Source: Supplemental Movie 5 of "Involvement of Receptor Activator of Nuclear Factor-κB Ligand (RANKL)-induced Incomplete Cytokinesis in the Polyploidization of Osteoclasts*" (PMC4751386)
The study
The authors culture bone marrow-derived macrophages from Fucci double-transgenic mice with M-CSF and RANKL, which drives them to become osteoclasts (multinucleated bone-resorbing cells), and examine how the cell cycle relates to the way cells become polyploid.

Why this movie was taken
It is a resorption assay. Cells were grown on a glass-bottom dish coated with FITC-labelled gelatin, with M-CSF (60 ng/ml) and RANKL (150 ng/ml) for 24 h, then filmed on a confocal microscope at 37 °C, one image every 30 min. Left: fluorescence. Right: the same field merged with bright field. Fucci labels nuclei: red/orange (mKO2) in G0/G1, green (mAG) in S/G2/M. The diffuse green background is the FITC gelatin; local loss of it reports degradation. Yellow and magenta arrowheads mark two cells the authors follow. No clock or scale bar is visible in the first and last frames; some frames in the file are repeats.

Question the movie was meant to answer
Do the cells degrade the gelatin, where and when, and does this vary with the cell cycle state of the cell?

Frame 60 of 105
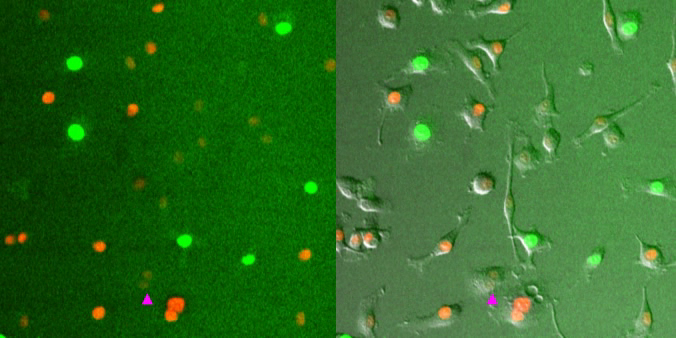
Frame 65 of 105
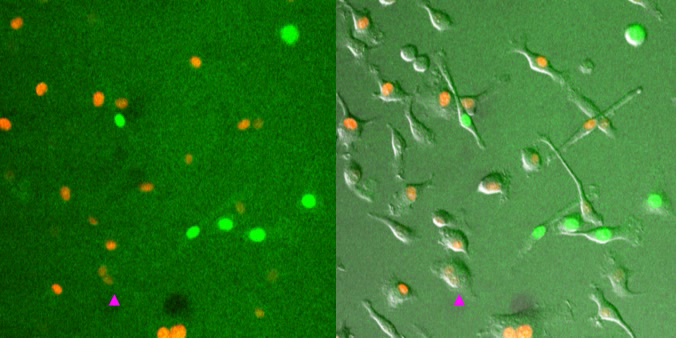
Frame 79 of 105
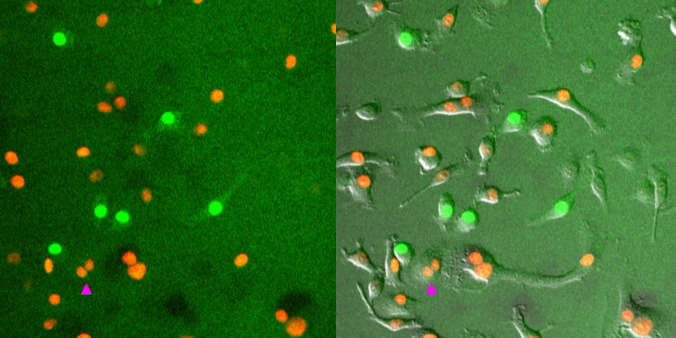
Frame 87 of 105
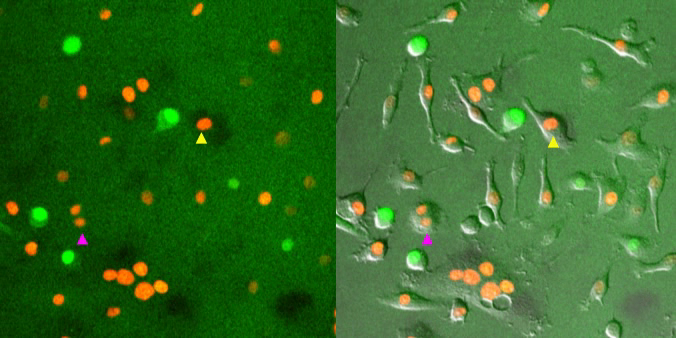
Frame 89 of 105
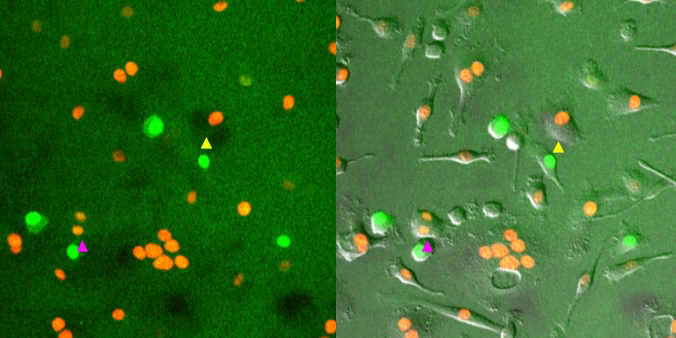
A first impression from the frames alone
Nuclear hue in G0/G1 cells seems to follow the gelatin beneath, so hue matching is weak evidence for reporter mixing after fusion. Frames: the large cell's nuclei look redder over a patch (frames 60, 63, 69, 79) and lighter orange off it (54, 57, 65, 72, 78, 81). The yellow-marked nucleus and its newcomer at frame 96 look redder at their patch, as does the lower-right cell at 104-105. Early mKO2 nuclei are also redder on the dim-gelatin side of the field. Inference: FITC signal from below adds to the green channel within the nucleus, so local digestion removes it. This would undercut the notes' use of converging hue (frames 93-101) as proof of Cdt1 mixing, though not the convergence of brightness. It would also make the nucleus a window on gelatin directly beneath it, suggesting digestion under the nucleus itself by frame 60. Judged by eye from contact sheets.

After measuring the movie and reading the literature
Glowing gelatin underneath tints the orange nuclei
In this movie the orange nuclei look redder or yellower largely because green light from the fluorescent gelatin beneath them adds to their own colour, so two nuclei matching in hue is poor evidence that they share their contents.

What could not be tested comes first. There are no raw channels, no z-stack and no gelatin in another colour, and the gelatin-free movies came from another microscope. The optical cause is therefore inferred.

The observation itself holds. In the large low cell the main nucleus has green 94-126 on its pit (6 frames) and 133-153 off it (10 measurements), while red changes by about 3%. The hue flips as the cell steps on and off the pit, too reversibly for a cell cycle change. Nuclei lying across a pit edge are two-toned: green follows the gelatin in 22 of 23 nucleus-frames, 12 of them at this one cell's site. Swapping gelatin maps among nuclei removes the match.

The rule extends to the unclipped orange nuclei of this movie. Over 411 nucleus-frames, green equals a small share of red plus 0.87 of the surrounding gelatin; with gelatin read from frames in which the spot is bare, the slope on local loss is 1.02. Two gelatin-free movies show no such dependence. Results against a perfectly clean story: edge slopes near zero or low in four nucleus-frames, including the lower-right cell at 104-105, a weak positive red slope, an undetermined local slope before pits form, and noisier fits in clipped nuclei. The lower-right cell does have less green over its dark patch (60-87 against 103-124 earlier), though its identity was not tracked.

The simplest explanation is that FITC light adds to the green channel: an artefact of pairing green gelatin with a green reporter.

For the fusion argument, bright field shows the two yellow-marked nuclei in one cell at frame 96, but hue does not show that they exchange reporter. Red brightness is clipped in both nuclei. Green corrected for gelatin seemed to converge (47 against 71, then 77 against 69), but a control removed that support: 32% of unrelated bright pairs match as closely and 25% differ as much. Mixing is neither shown nor refuted.

As a window on the matrix, the nucleus is approximate. Hidden gelatin at frames 60 and 63 (0.55, 0.59) agrees with the bare pit at 61 and 64 (0.62, 0.60), less so at 67 and 69. The pit is visible beside the nucleus at frame 59, so digestion starting beneath it is not shown.

The source paper does not discuss the overlap in the passages and figures read. A later FUCCI study used Alexa-405 gelatin, a separate colour. This is a useful caution and ordinary as biology.

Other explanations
1. True mAG or Cdt1 change. Against: hue flips between successive frames with position and splits within one nucleus. Under 3%.
2. Red change or clipping. Against: about 3% red change, r = -0.05 with local gelatin. For: weak positive red slope in 65% of edge nuclei. About 1% as main cause.
3. Uneven light or focus. For: left-right gradient. Against: local slope 1.02 with background as covariate. Under 2% for patches; may contribute to the gradient part.
4. Video colour compression smearing surrounding green inwards. Against: nuclear green exceeds the surround and matches gelatin seen bare in other frames. Not tested on uncompressed data. Under 3%.
5. Acid quenching of FITC in place of digestion. The pit site stays at 0.56-0.63 after the nuclei leave, favouring loss; cytoplasm may still cover it. Not separated, and it does not change the hue result.

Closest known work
PMC13105138 (opened, passages) is nearest: FUCCI 4T1 cells on Alexa-405 gelatin, asking whether degradation depends on cell cycle phase. Same design; differs in using a matrix colour separate from both reporters, and the passages read do not describe the overlap. PMC4751386 (opened): the source, effect not described. Not opened: PMC5482982 (osteoclast resorption time-lapse), PMC9618187 (colocalization pitfalls); Bayarmagnai 2019 was unavailable. Left as new: only the measured size of the overlap in this one movie; that signals sharing a channel add up is established knowledge.

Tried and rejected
Rejected after a control: convergence of gelatin-corrected green as evidence of mixing. Rejected as over-read: that most pit loss fell in one interval; about 0.14 to 0.21 of reference was lost between frames 57 and 59, with decline before and after. Red change as cause. Nucleus-edge effects, by map swap. Clipped nuclei give unstable red coefficients. Early frames cannot test the local slope. Searches found no report of the overlap.

